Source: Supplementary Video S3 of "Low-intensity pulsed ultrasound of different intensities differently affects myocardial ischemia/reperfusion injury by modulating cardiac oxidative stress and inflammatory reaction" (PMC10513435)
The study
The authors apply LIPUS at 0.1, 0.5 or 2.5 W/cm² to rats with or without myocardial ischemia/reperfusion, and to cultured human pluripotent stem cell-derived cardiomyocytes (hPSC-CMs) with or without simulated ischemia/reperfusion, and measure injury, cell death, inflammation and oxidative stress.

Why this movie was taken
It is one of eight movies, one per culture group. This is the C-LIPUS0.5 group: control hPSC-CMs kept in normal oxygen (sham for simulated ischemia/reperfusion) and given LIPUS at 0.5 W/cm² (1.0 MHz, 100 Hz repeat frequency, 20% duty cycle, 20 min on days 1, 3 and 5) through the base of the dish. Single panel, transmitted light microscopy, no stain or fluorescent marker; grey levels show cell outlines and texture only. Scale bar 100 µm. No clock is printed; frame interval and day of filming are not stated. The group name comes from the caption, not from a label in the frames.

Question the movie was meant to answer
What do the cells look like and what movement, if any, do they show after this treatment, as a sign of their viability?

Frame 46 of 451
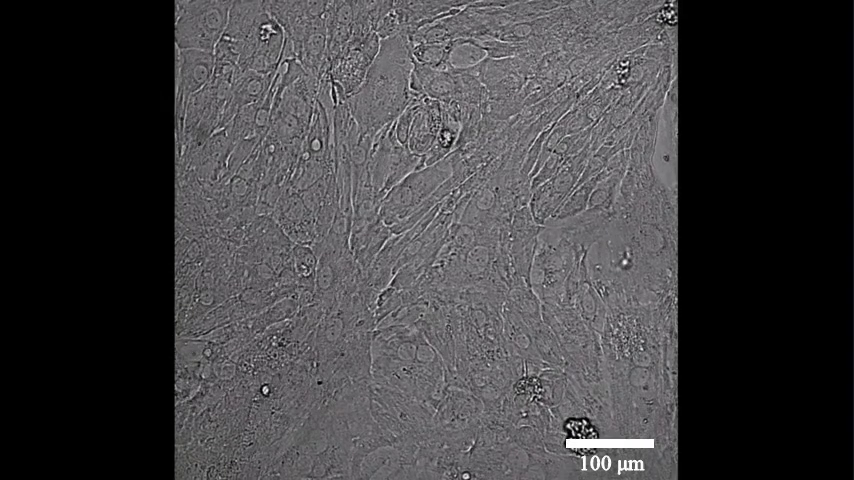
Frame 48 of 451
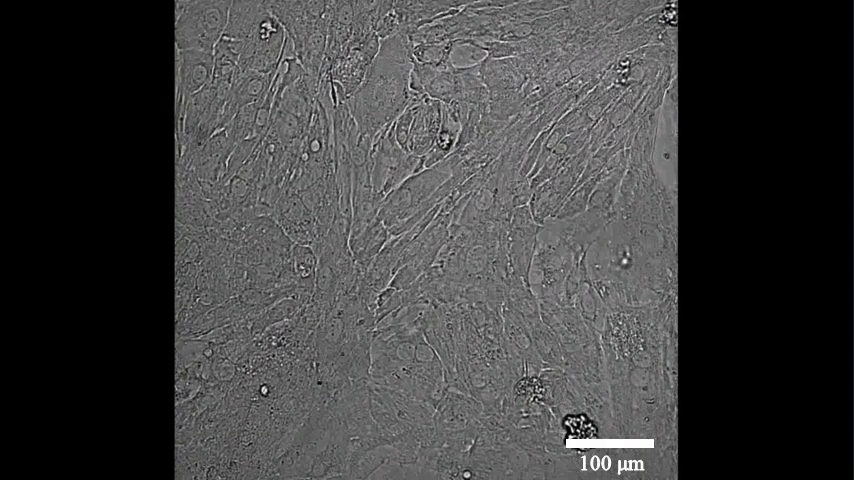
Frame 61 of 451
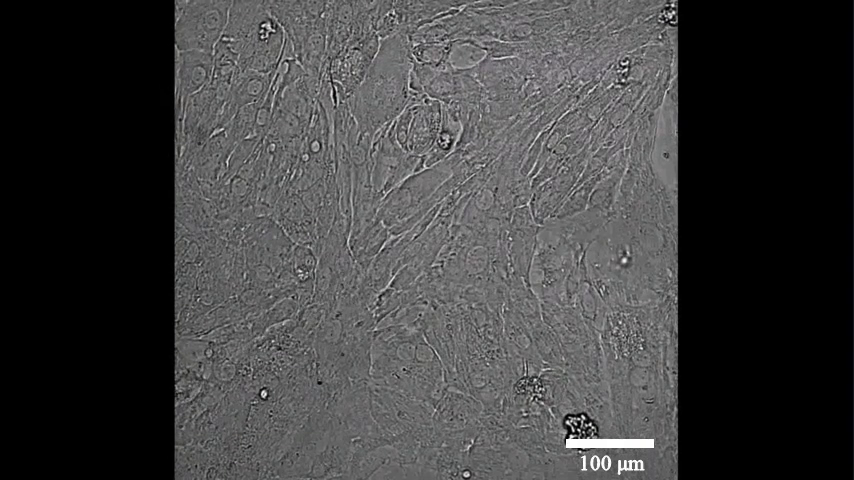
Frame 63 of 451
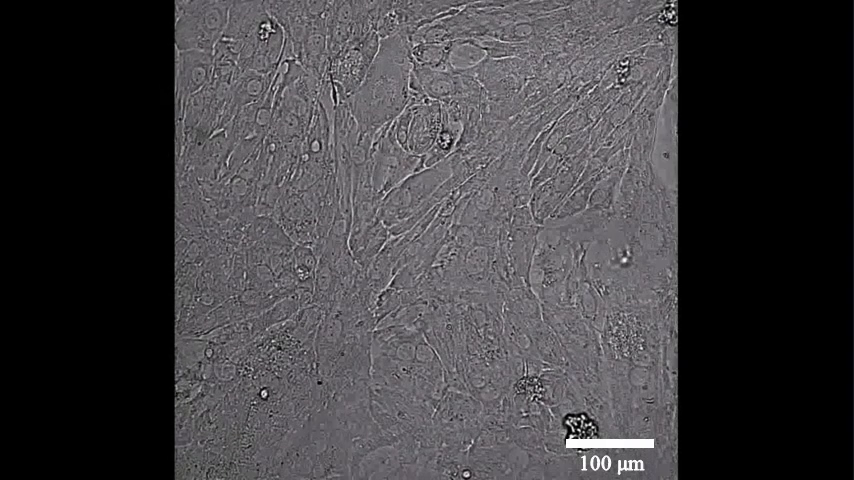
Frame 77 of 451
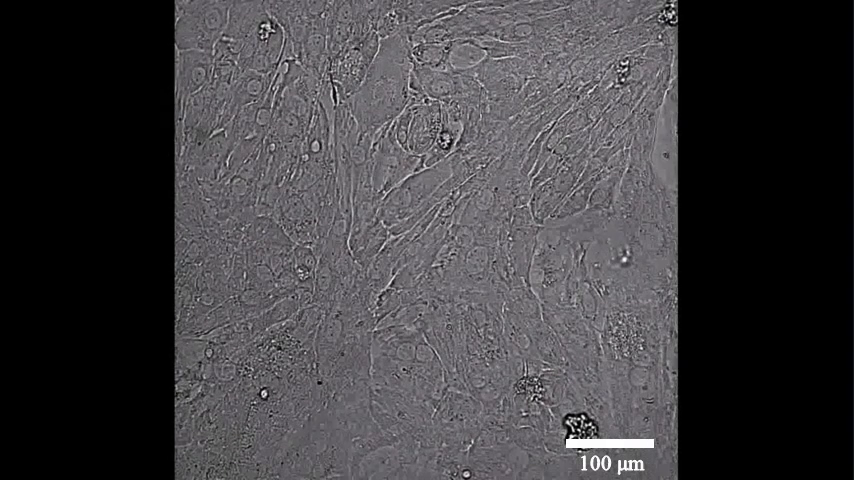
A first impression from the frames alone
Two regions of one sheet follow different subharmonics (1 in 2 and 1 in 3) of the same base rhythm. Seen: over 14 beats the lower-left cells contract every time. The bundle buckles on odd beats (15, 78, 148, 213, 282–283, 346, 408). The margin is pulled inward only on beats 3, 6, 9 and 12 (78, 183, 282–283, 378) and outward on the rest. Both regions join on beats 3 and 9 only, so the sheet cycles through a six-beat sequence of mechanical states. Inference: a dish-wide alternans would give one common ratio. Two coexisting integer ratios suggest that each region has its own recovery time or coupling strength, or is a slow oscillator entrained by the main pacemaker. Only about two full six-beat cycles fit in the movie.

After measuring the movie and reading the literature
Neighbouring heart-cell patches repeat movements at different intervals
In one 14-beat movie of beating human heart cells, one spot moved the same way on all 14 beats, patches elsewhere switched between two movements on alternate beats, and a clump at lower right reversed its movement on exactly beats 3, 6, 9 and 12; whether any patch electrically skips beats was not tested.

Heart cells in a dish are expected to beat together, and the source paper calls the movement in these movies 'synchronous pulsation', a sign of viability. The question was whether patches of one sheet follow different ratios of the same beat.

As movement, they do, in this one movie. Over 14 beats a droplet at lower left moved the same way 14 of 14 times. A clump at the upper end of the right-hand bundle made its main downward stroke on seven of seven odd beats and on none of seven even beats. The dark clump at the scale bar was pulled up on beats 3, 6, 9 and 12 and pushed down on the other ten, as the eye confirms. A tile scan found exact alternation in 73 of 288 tiles, in both phases, and exact mod-3 in about 10, all at lower right. The scan tried many directions and was not permutation-tested; an earlier, less sensitive scan found no mod-3 tiles.

What is not shown is that any patch skips a beat. Parts of the bundle move about 1 px on even beats as well, in the opposite direction, and the top-right clump still slides sideways. Some tiles follow irregular sequences, and an upper-left clump fits neither ratio. Local block with passive pulling remains the best account at about 0.45; a changing order of contraction on a rigid dish is close behind at about 0.25. Slow locked oscillators are possible, but timing is blurred by held frames, and the single early movement, on beat 9, reversed before the main stroke. Voltage or calcium recording and pacing are needed and cannot be run on these files.

Alternation is extensive in Video 2, weak in untreated Video 1, brief in Video 5, and absent from the final scan of Videos 4 and 7. The mod-3 pattern is absent from all five. Ultrasound is not implicated.

The passages read and Figure 2 neither report nor plot this. Other figures, including those with hPSC-CM assays, were known only from captions. The nearest opened paper describes opposite-phase alternans islands in paced rat monolayers. Regional desynchrony in videos and drug-induced alternans in human cells are also known. Seven searches found no unpaced human sheet with 1:2 and 1:3 together, so this is one new example of a known kind, spanning just over two six-beat cycles.

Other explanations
1. Changing activation order or mechanical tug-of-war: every patch contracts on every beat but wins or loses against its neighbours depending on order (about 0.25). For: opposite-direction movement on odd and even beats, 11 tiles passing both parity patterns, early and late phases differing. Against: the loss of the main stroke in the top-right clump.
2. Slow oscillators locked 1:2 and 1:3 to the pacemaker (about 0.15). For: on beat 9 the scale-bar clump shifts 0.7 px about 3 frames before the lower-left cells. Against: that shift reverses before the main stroke, which comes about 2 frames after the lower-left cells; on beat 12 the clump's main stroke also trails. All within codec uncertainty.
3. Calcium or mechanical alternans (about 0.1): fits 1:2 in both phases; needs something more for 1:3 with sign reversal.
4. Codec, drift or selection artefact (about 0.03). Frozen frames exist, and their relation to beat number was not formally tested; but 4-6 px displacements of a dark clump are seen by eye while other regions update. Chance of a pre-stated pattern is 1 in 1001 (4 of 14) or 1 in 3432 (7 of 14), but place, direction and ratio were chosen after looking, so these are not p-values.
Remainder (about 0.02): none of these.

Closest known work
Nearest opened: PMC4829862 (passages): paced rat ventricular monolayers with myofibroblasts and reduced Cx43 form islands of opposite-phase action-potential alternans, with conduction block at high myofibroblast share. Same: spatial islands, beat-to-beat alternation, opposite phase. Differs: paced, rat, voltage recorded; no 1:2 with 1:3 in the passages read.
PMC8886216 (passages): video analysis finds sub-regions of cultured cardiomyocytes out of step with the field. Same: regional desynchrony from bright-field video. Differs: no integer-ratio pair in the passages read.
PMC11666346 (passages): isoproterenol-induced alternans in hiPSC-CMs; human, but drug-induced and one 1:2 ratio.
PMC9299844 (keyword search, no match; abstract): complex contraction profiles on rigid dishes, relevant to rival 1. PMC7511828 (keyword search returned only references; abstract): motion vectors in hiPSC-CM sheets.
From memory, unchecked: N:1 entrainment and Wenckebach sequences in driven cardiac cells are classical.
Left as new: 1:2 and 1:3 movement patterns together in one unpaced human sheet, one movie.

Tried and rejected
Dense optical flow gave spurious large fields at lower left on beats 3, 6, 7 and 13; replaced by template matching. Fixed-window beat averages diluted short movements and missed the visible clump in the mod-3 test; replaced by peak excursion per beat, without a permutation test. Onset lag was inconclusive. A dose link is unsupported: one movie per group, alternation extensive in Video 2 and weak in sham Video 1. In Video 2 the last interval is only 15 frames yet the alternating order holds; this was not interpreted further.

